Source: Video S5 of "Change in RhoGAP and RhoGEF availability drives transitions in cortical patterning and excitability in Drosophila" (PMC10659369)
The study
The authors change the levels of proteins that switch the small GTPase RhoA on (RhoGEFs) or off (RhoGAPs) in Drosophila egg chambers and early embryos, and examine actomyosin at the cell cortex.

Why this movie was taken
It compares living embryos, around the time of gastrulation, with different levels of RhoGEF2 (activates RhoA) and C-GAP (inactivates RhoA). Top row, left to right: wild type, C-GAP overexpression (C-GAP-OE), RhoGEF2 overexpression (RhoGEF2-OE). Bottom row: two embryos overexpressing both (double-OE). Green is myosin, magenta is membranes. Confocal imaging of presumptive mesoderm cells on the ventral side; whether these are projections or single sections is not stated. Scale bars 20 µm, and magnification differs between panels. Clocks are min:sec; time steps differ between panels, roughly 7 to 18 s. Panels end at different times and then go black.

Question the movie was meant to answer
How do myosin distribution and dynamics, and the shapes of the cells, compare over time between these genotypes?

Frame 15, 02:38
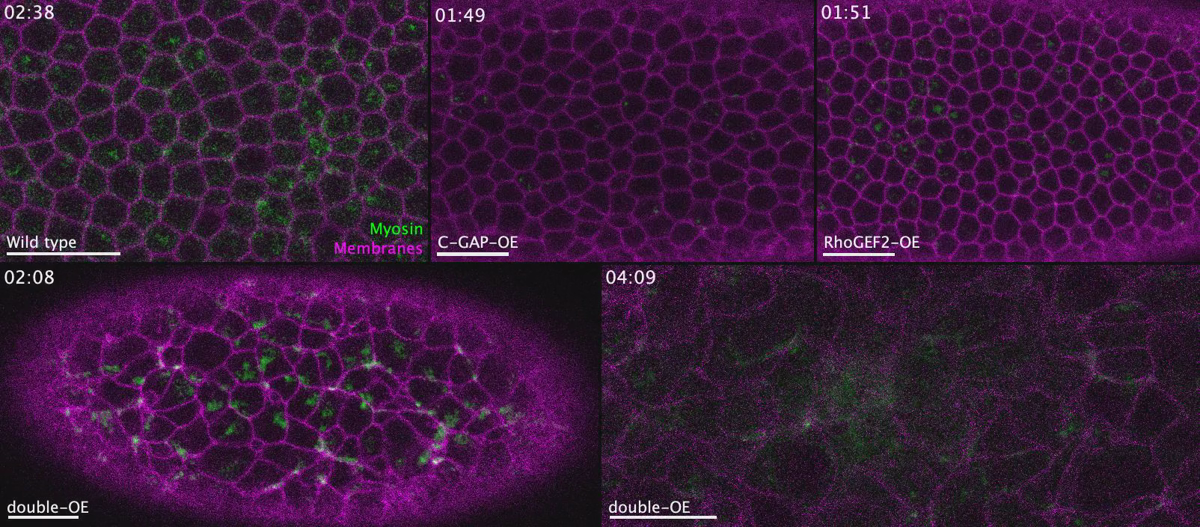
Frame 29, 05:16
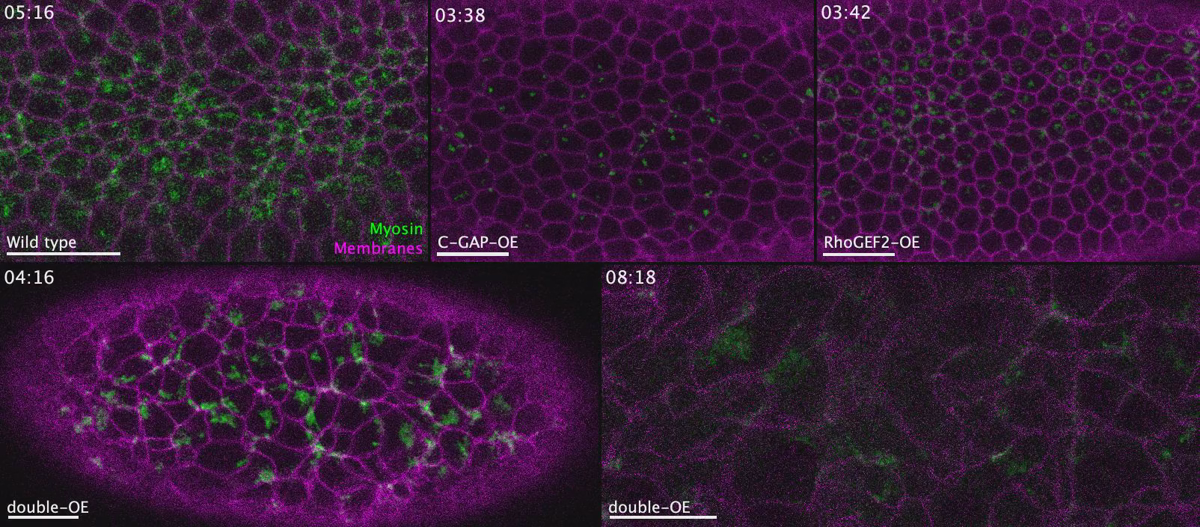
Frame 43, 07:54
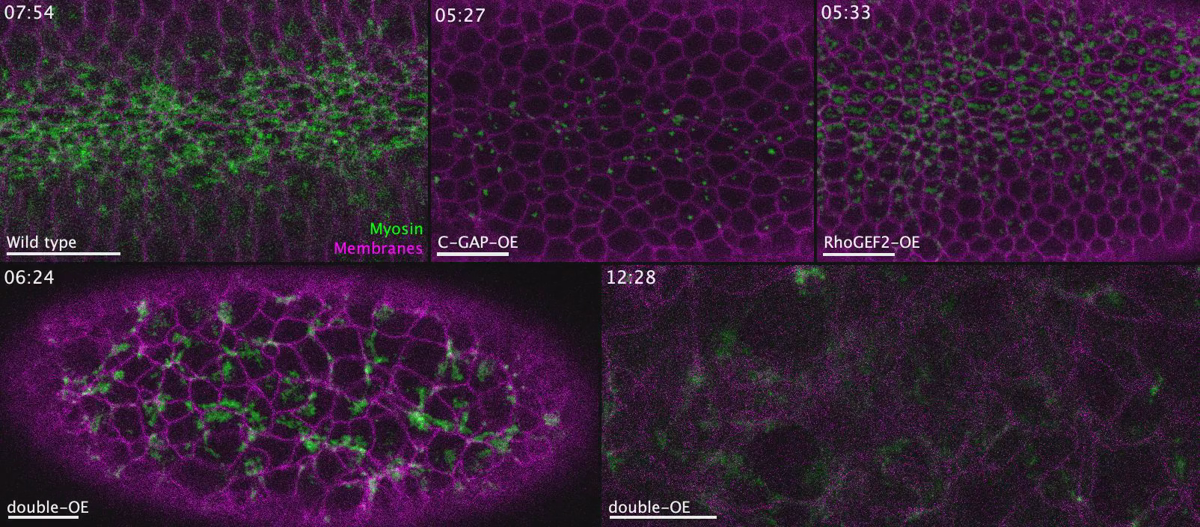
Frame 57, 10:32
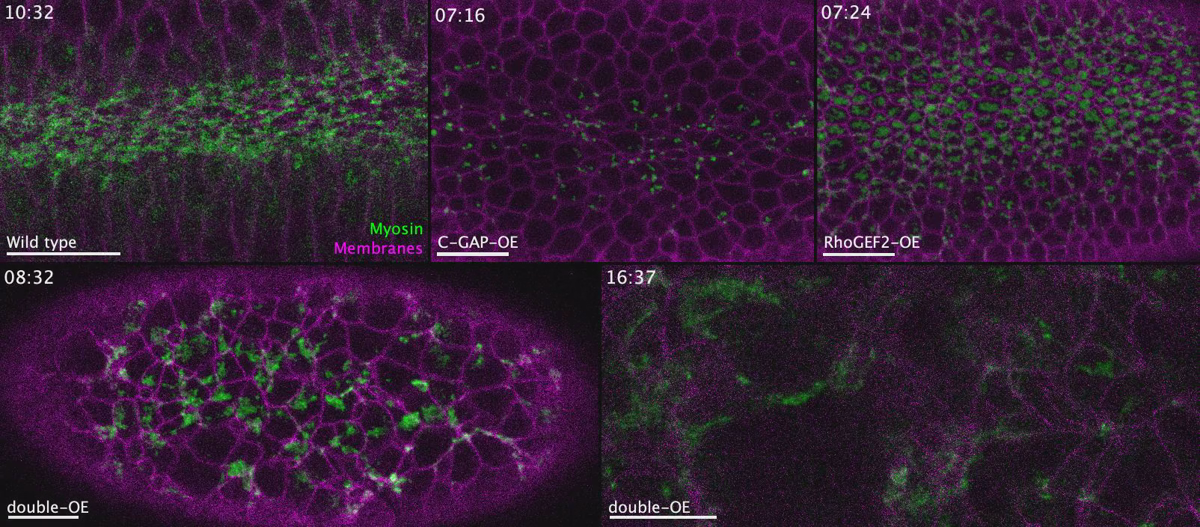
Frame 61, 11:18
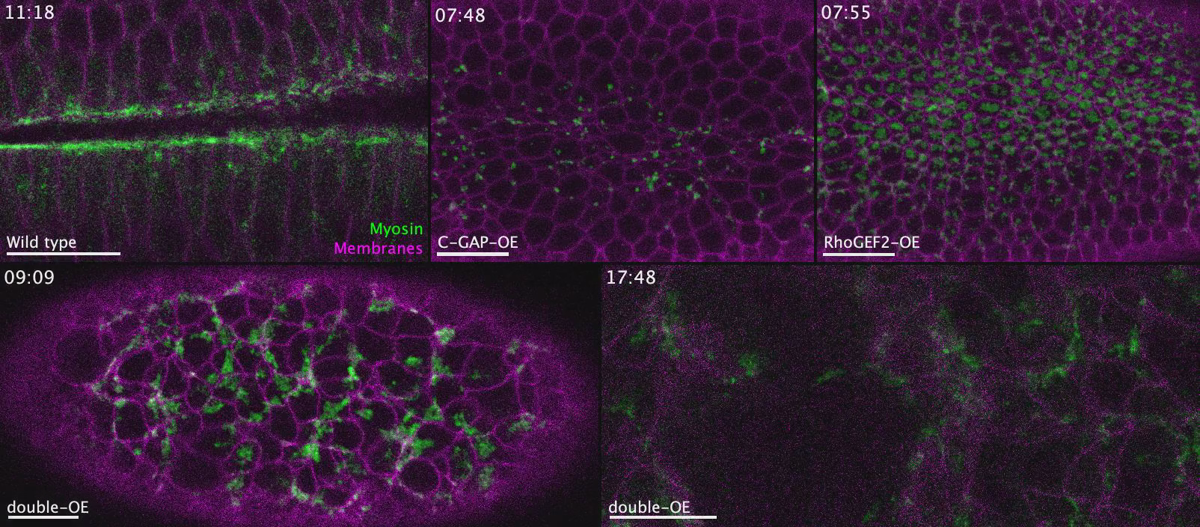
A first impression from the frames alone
Myosin arcs run around an apex with myosin on both sides of shared junctions. Myosin works its way around a large open apex over about 35 seconds, lying on both sides of the junctions it passes. Matching activity in neighbouring cells suggests that contractility is coupled across junctions, either mechanically or by a signal, rather than each cell oscillating alone. The coupling mechanism is a guess, and the spatial resolution may not assign myosin securely to one cell.

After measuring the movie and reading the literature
Myosin circles in some cells; cell-to-cell coupling unproven
In one fly embryo with extra amounts of both a RhoA activator and a RhoA inhibitor, myosin circles the edge of some cells (about a quarter by our measure) roughly once every two minutes, while the apparent matching of myosin across cell borders is weak, very short-ranged and mostly found where myosin lies on the border itself.

First, what cannot be settled here: only one double-OE embryo could be segmented, and who owns myosin at a border needs mosaic labelling. Any coupling mechanism is untested.

In embryos overexpressing both RhoGEF2 and C-GAP, myosin moves across cell apices instead of pulsing. The first reader saw arcs running round a large apex with myosin on both sides of shared borders, and proposed that contractility is coupled across junctions. The picture is right: an arc in frames 38-44, and two bands with a dark gap between them in frames 41-44. The inference is not supported.

Followed for 9 minutes, some myosin patches circle the apical margin. The rotation index exceeds 0.5 in 11 of 44 cells, and 9 of 44 make at least three net turns; the best make four to five, at about two minutes per turn. A strict null, mixing components from different cells, already gives two turns in 26% of cells against 41% observed, so the population excess is modest although the best cells are clear. Large rotor numbers cannot be credited to genotype: control cells are smaller and were recorded for less time, and in the shared size range the counts are low everywhere (2 of 17 double-OE).

Does a cell's myosin follow its neighbour's? Whole junctions show nothing (r = 0.016, 211 junctions). Facing thirds correlate at 0.134 within 2.2 um of the border, more than in the control panels. But the signal peaks without delay and halves slightly further in, neighbour polarity falls inside its null once the outer 1.4 um is dropped, and the correlation nearly vanishes where the border carries little myosin. Gapped double bands are no commoner than random pairing gives. Rotation directions of 63 neighbour pairs are unrelated.

Some measurements go the other way. Realistic blur does not reproduce the near-border value, both sides are bright deep inside slightly more often than chance (1.0% against 0.7%), and about 5 of 24 close rotor pairs look phase-locked. Weak contact-range coupling keeps about a 20% chance.

The paper reports travelling waves in intact cells, shows curved tracks over 30 s and gives intact-cell speeds near 0.2 um/s; the rotors move at 0.14-0.21 um/s, so they are probably the same waves watched for longer. I found no report of repeated circling or of neighbour correlation. Spiral Rho waves from combined GEF and GAP are known in frog oocytes, and neighbour coordination of pulses has been tested in wild-type furrows. What remains is a new case of a known kind.

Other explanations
1. Real coupling across junctions. For: near-border r 0.134 above shuffle and larger than in controls; non-neighbours -0.016; about 5 of 24 close rotor pairs exceed their own phase-lock limit. Against: peak at zero lag, loss with depth, chance rate of gapped pairs, no relation of rotation direction. Pair test is weak: two statistics per pair, few cycles, some pairs need not touch. A zero-lag peak does not by itself exclude mechanical coupling faster than 9 s. About 20%, as a weak contact-range effect.
2. One patch lying on, under or tilted across the border, or a misplaced outline. For: correlation goes where junctional myosin is low; waves are apical and lateral; the paper's comparable images combine a myosin projection with one membrane section. Against: does not explain frame 42. Not simulated. About 65% as main source of the near-border excess.
3. Optical or video-colour blur. Contributes but is not enough at realistic widths (membrane FWHM about 4.1 px). About 10% as sole cause.
4. Apparent rotation from independent oscillations of similar period. For: the cross-cell null alone gives at least 2 turns in 26% of cells. Against: observed 41%, and stripes of 4-5 turns in single cells. The null is built from the rotors' own components, so it may be strict. About 25% for the population claim; much less for the best cells.
5. Circling depends on apex size or record length, not genotype. Control cells are smaller (median 32-42 against 64 um2) and records shorter (304-363 against 548 s). In the shared 20-60 um2 range index above 0.5 is 2 of 17 double-OE, 1 of 13 WT, 4 of 92 C-GAP-OE, 2 of 76 RhoGEF2-OE. Not excluded, about 40%.

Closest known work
Nearest: PMC10659369 (source, opened). Same embryos; travelling waves in intact cells and their speed are reported. Left as new: that in some cells the wave circles the apex for several turns, with about 2 min per turn, and that neighbour matching is weak.
PMC4445457 (Xie and Martin 2015, opened at passages): neighbours co-occur more with ratcheted pulses than in randomised wild-type data. Same question and type of null; differs in pulses, wild type.
PMC9206115 (opened at passages): Ect2 plus RGA-3/4 gives spiral Rho waves in frog oocytes. Same GEF-plus-GAP logic; differs in one large cell without junctions.
PMC9000090, PMC5362241, PMC12148041: seen in search only, not opened (models of RhoA waves and junctional fronts; waves in fat body cells).
Searches: checks, on titles and abstracts only.

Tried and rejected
Whole-junction strips at lags 0-10: no correlation. Shared or opposed rotation of neighbours: none. Phase-locking of rotor pairs: about 5 of 24, too few cycles to trust. Handedness: 18 against 22. Sign-randomised rotation null: too lenient. Time-shift null: control panels also exceeded it, so a cross-cell null was added and the claim narrowed. Earlier claim that rotors are 28% of double-OE against 2-5% of control cells: dropped as evidence for genotype, because cell size and record length differ. A check failed on a code error and a check returned nothing; rerun in checks.

